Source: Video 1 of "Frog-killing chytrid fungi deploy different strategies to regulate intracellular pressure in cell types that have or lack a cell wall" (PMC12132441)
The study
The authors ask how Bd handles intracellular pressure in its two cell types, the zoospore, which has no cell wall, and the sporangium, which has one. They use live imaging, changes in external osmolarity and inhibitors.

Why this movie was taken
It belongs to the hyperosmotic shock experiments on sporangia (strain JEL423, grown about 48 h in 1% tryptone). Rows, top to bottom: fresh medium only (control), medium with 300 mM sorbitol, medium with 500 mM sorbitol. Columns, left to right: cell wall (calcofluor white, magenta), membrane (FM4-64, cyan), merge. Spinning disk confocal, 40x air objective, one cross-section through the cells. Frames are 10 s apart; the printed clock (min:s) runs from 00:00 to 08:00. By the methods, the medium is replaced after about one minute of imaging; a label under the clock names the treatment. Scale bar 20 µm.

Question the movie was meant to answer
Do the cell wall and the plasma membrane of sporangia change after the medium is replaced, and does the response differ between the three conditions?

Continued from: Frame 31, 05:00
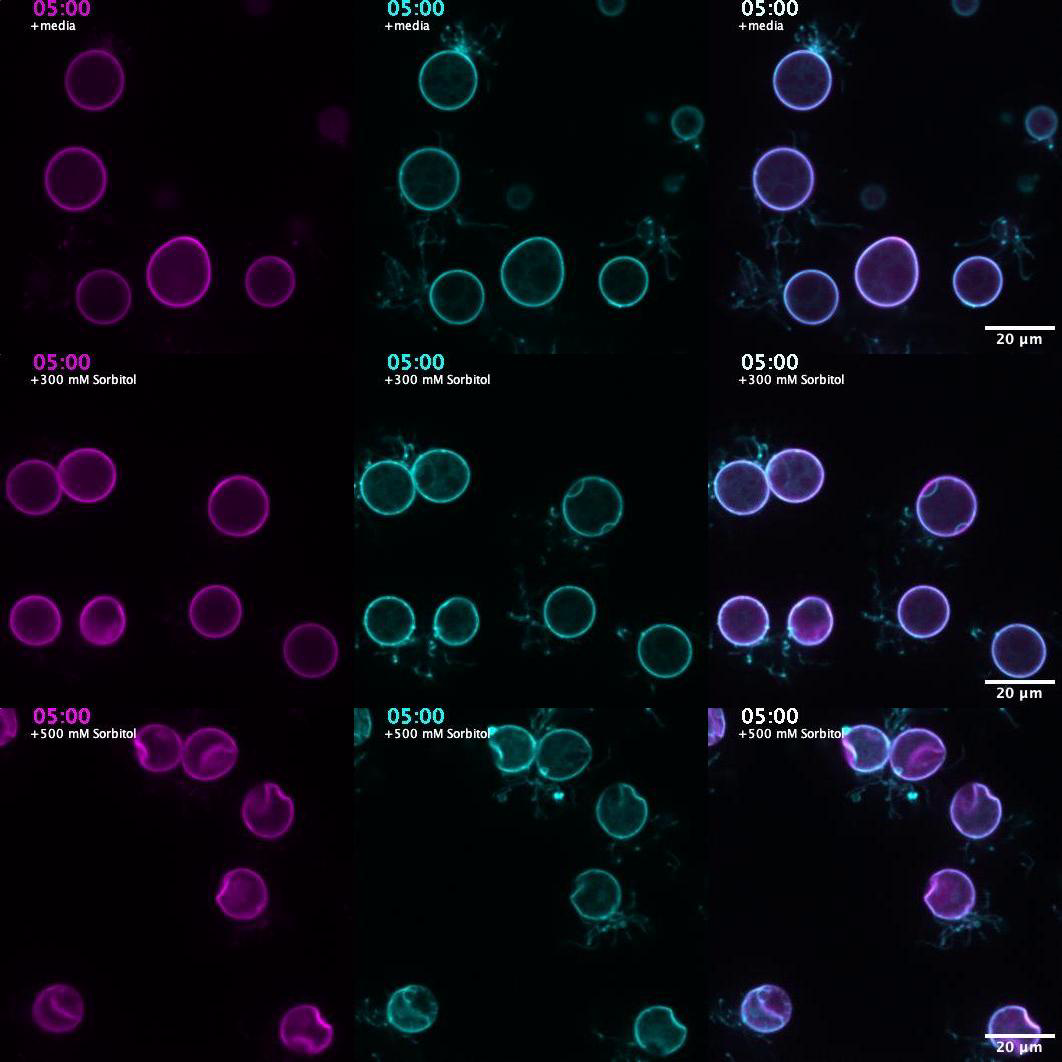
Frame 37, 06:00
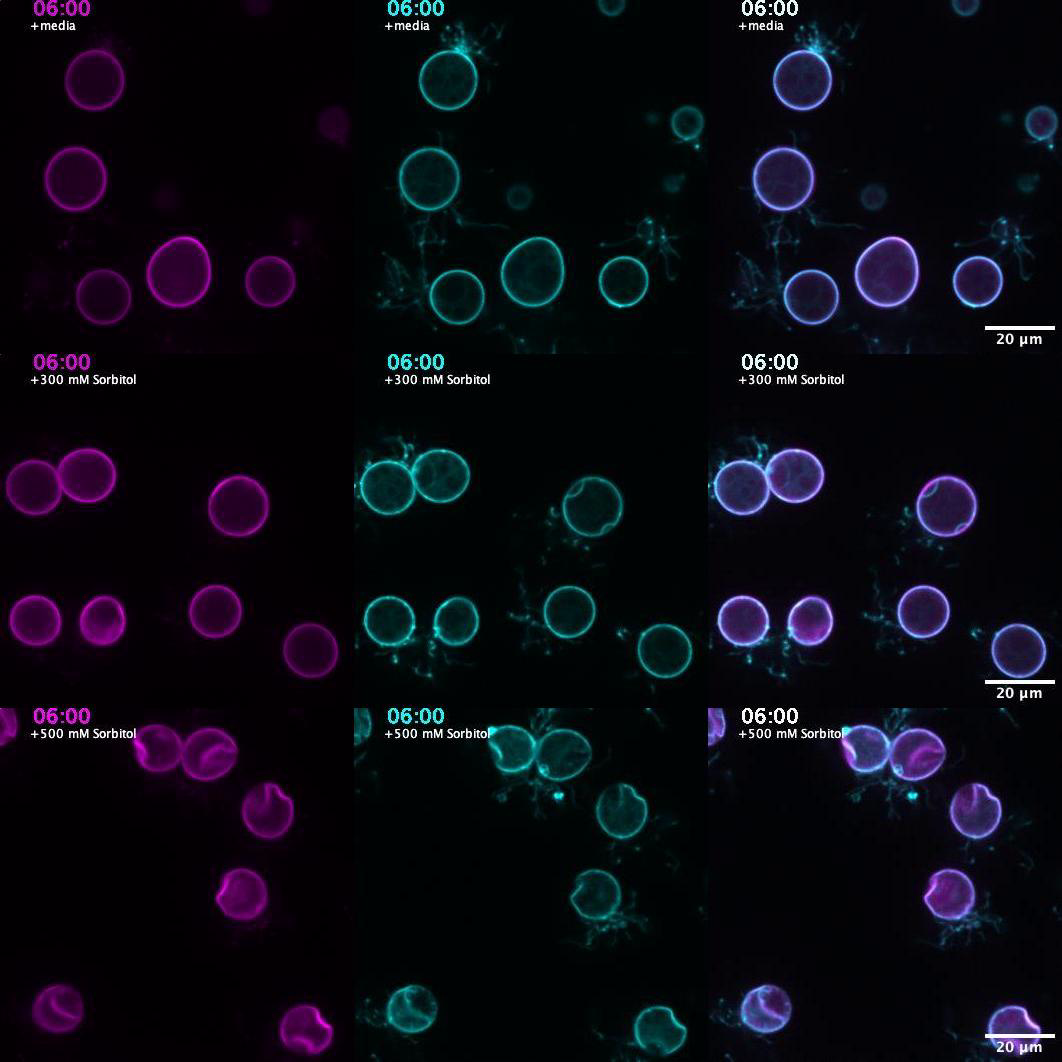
The sporangia remain close to a new osmotic steady state, nearly five minutes after the medium change. In the 300 mM cell with local plasmolysis, both FM4-64 pockets keep their sites beneath a smooth calcofluor wall and hold nearly the same depth, about 2.5 and 1.4 µm at the end, so the membrane is not peeling further. Its neighbours keep their reduced size.

The 500 mM sporangia keep their folds. Regained turgor should push these dents outward, so their persistence argues against any substantial pressure recovery so far. In the second cell of the touching pair, the cap of FM4-64 near its neighbour enlarges and begins to hollow in its centre by about 05:50, without a matching calcofluor fold. This could be a deepening membrane pocket or a vacuole just beneath the membrane; if a pocket, folding and peeling can occur in the same cell. The other rounded FM4-64 profile, beside one cell's fold, opens into a simple curve along the fold, so membrane there is either settling back onto the wall or leaving the section.

Controls hold their size and smooth outlines, so neither imaging nor time alone produces these shapes.

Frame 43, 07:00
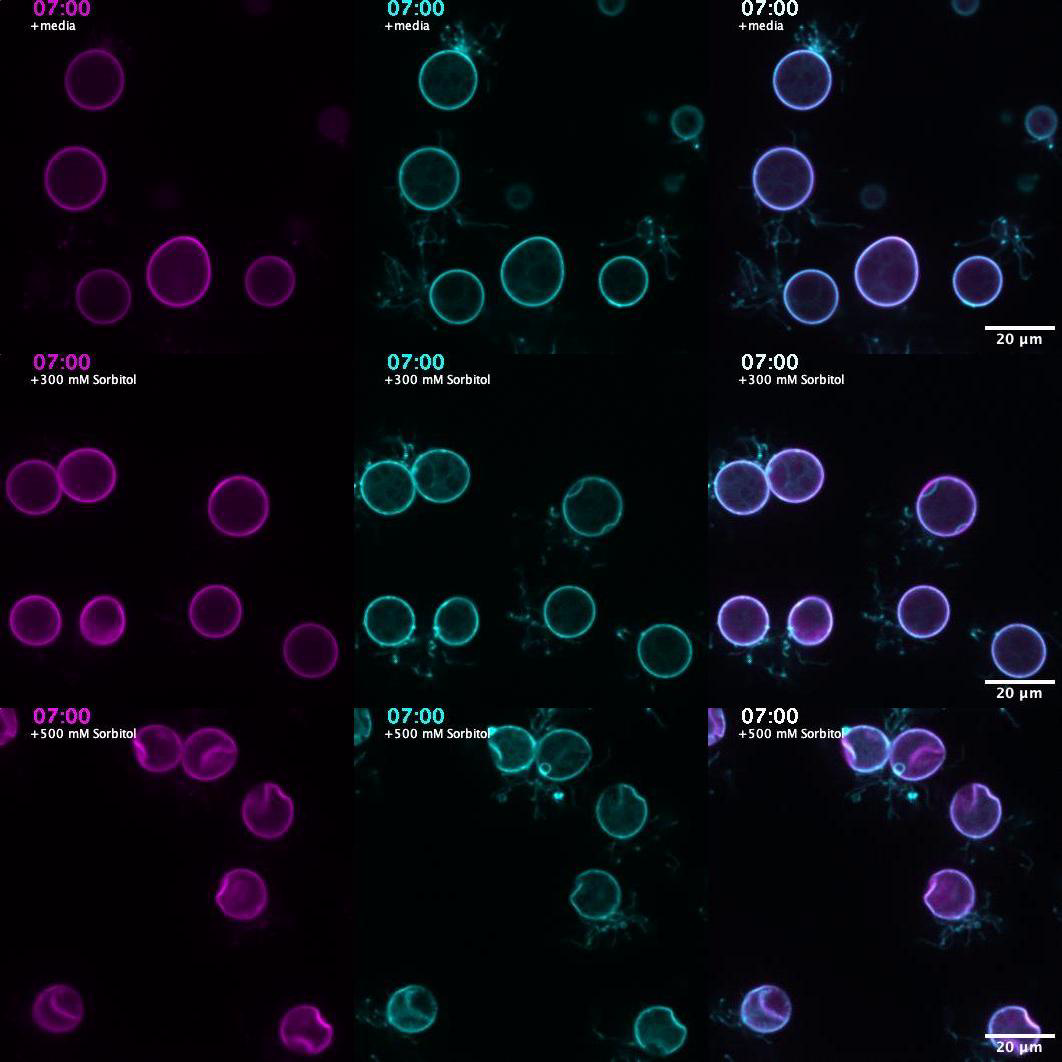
One 300 mM sporangium has begun to reverse its local plasmolysis. Both FM4-64 pockets become shallower over this minute, from about 2.5 to 2.2 µm and 1.4 to 1.1 µm, beneath a smooth calcofluor wall of constant diameter. The wall rings in this row stay equally sharp, which makes focus drift a less likely cause. In the smallest 300 mM cell the diffuse internal calcofluor also fades, as expected if a shallow wall dent is relaxing. Both changes would follow from the protoplast regaining a little volume, through solute production or uptake, or slow sorbitol entry.

One 500 mM cell is still rearranging membrane. In the second cell of the touching pair, the hollowing FM4-64 cap near its neighbour opens by about 06:40 into a closed ring, 2.5 to 3 µm across. Calcofluor shows no matching ring or new fold, so membrane moves here independently of the wall. A closed outline in one section fits a vacuole or large vesicle, or an inward pocket cut across, so it does not prove that membrane has pinched off. In other fungi, hyperosmotic medium promotes large plasma-membrane invaginations that probably store membrane left over after shrinkage [PMC9781077].

The other 500 mM cells keep their folds, and controls are unchanged.

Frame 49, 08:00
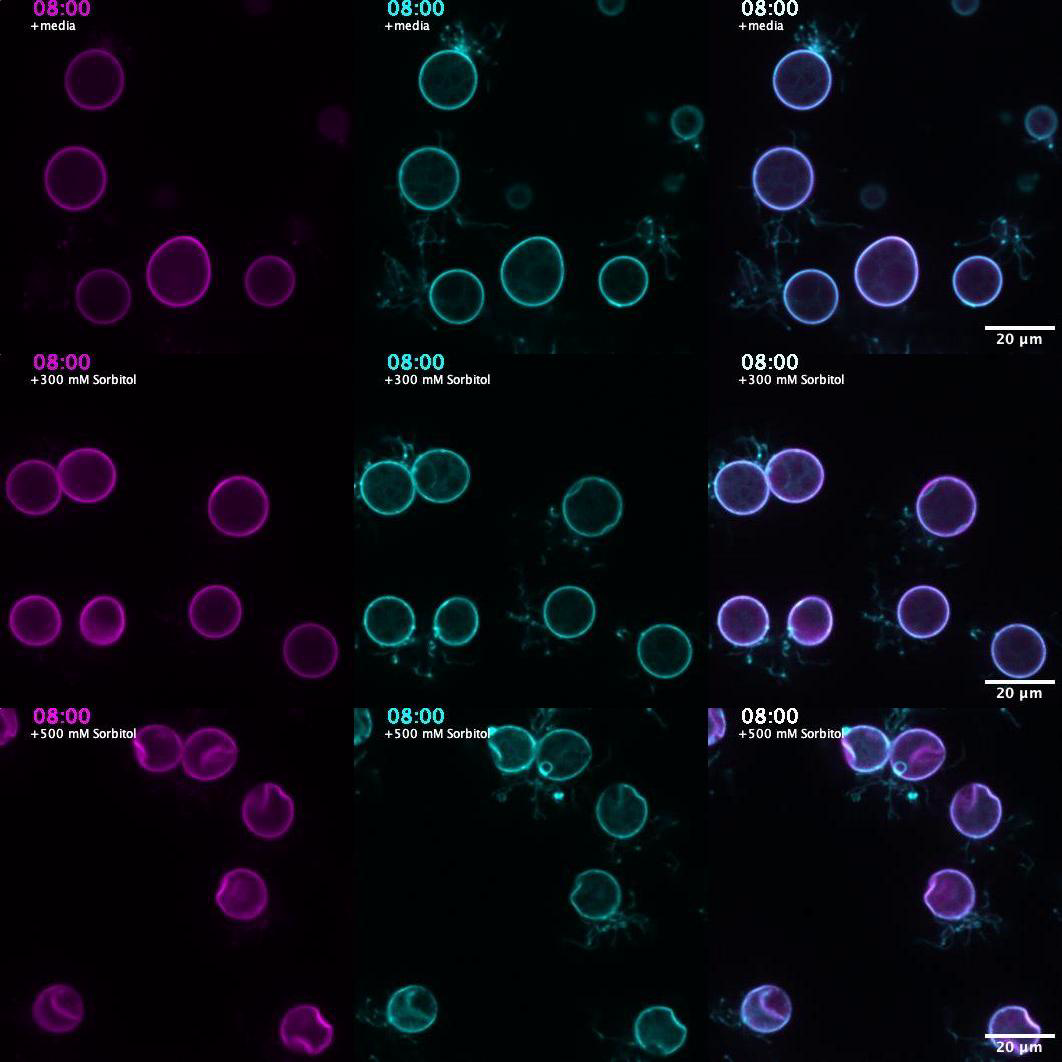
The 300 mM sporangium with local plasmolysis goes on reversing it. Its two FM4-64 pockets shrink further, from about 2.2 to 1.6 µm and 1.1 to 0.7 µm, while the calcofluor wall stays smooth and the cell keeps its diameter. The smallest 300 mM cell again loses internal calcofluor, consistent with its dent relaxing. The protoplasts have probably regained a little volume. No 300 mM cell has widened measurably, so nothing shows that the membrane again presses hard on the wall.

The 500 mM sporangia stay folded, and the area inside their outlines hardly changes. At least two dents become slightly shallower in both wall and membrane, which may mean a little water is returning, but it is too small to claim rising pressure. The FM4-64 ring in the touching pair persists and its hollow centre widens, so it is a growing compartment or pocket, or one drifting into the section, rather than a passing ruffle.

Controls remain round. Over the movie, the graded response (wall recoil with at most local peeling or shallow denting at 300 mM, buckling at 500 mM) supports sporangia holding turgor against a stretched, flexible wall.

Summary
Bd sporangia appear to hold turgor: the membrane presses outward on a chitin-containing wall that stretches elastically. From 00:00 to about 01:20 all cells keep their size, with FM4-64-marked membrane against calcofluor-stained wall. Sorbitol then draws water out, and both treated groups are shrinking by 01:30.

At 300 mM, diameters fall by about 5% at 02:00 and 7% (6 to 9%) from 03:00, roughly a fifth of the volume if cells shrink evenly. Most outlines stay round, as expected if the wall recoils while losing tension. From about 02:50 one cell's membrane bows inward at two sites, probably local plasmolysis; the larger pocket reaches about 2.6 µm by 04:30, holds until about 06:00, then shrinks to 1.6 µm by 08:00. The smallest cell probably dents outside the section, and this also fades after 06:00.

At 500 mM, cells first shrink smoothly by about 9% in diameter, then buckle between about 01:50 and 02:00. Dents deepen until roughly 02:30, then hold as water flow probably nears balance. Membrane largely follows the folded wall, but in two cells it forms rounded profiles that the wall does not share. Some dents are slightly shallower by 08:00.

Controls do not change, so sorbitol rather than imaging or medium exchange drives these responses. Full recovery of turgor is not shown.

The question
The movie answers clearly that wall and membrane change after sorbitol but not after fresh medium, and that the response depends on dose. Comparing 00:00 or 01:20 with 03:00 shows it: controls are unchanged, 300 mM cells are smaller but mostly round, and 500 mM cells are smaller and dented in both markers. Widespread separation of membrane from wall does not occur; one 300 mM cell shows probable local separation (02:50 to 08:00).

The movie only partly answers whether cells adapt. From 06:00 the pockets and the probable dent at 300 mM both recede while wall focus stays constant, which suggests early recovery, but diameters do not increase. The study's longer movie (Supplemental Video 2) shows folded 300 mM walls smoothing within about 15 to 20 min, and most 500 mM walls within roughly 40 to 95 min. There 300 mM cells clearly fold, so the dose at which walls buckle varies between cells or cultures. There are few cells per condition, one optical section, and no direct pressure measurement.

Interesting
1. The 300 mM membrane detaches at two fixed sites while the wall stays round, and FM4-64 on the wall line above the larger pocket falls to about half. In other fungi the membrane is held to an elastic wall at many adhesion sites and plasmolysis is unusual [PMC9781077]. Adhesion may be weaker at these two sites, although vacuoles could look similar. Moderately sure. Test: z-stacks with a plasma-membrane protein marker and a wall-permeant fluid dye, which should fill a true gap.

2. Most 500 mM cells form one dominant dent, and one forms two, rather than many wrinkles. Simple thin-shell buckling would do this, but a thinner wall patch, such as a future discharge site, could set the position. The dents are clear; the cause is a guess. Test: repeat shock and washout to see whether dents recur at the same site, and map wall thickness by electron microscopy.

3. In one 500 mM cell, an FM4-64 spot that appears before 04:00 grows into a cap, hollows from about 05:50 and becomes a ring about 3 µm across by 08:00, without a matching calcofluor ring. It may store excess membrane, like the invaginations that hyperosmotic medium promotes in other fungi [PMC9781077], or be an internalised vacuole. The sequence is clear, but its identity and any link to shock are uncertain. Test: z-stacks, brief dye pulse and washout, and endocytosis inhibitors, compared with controls.

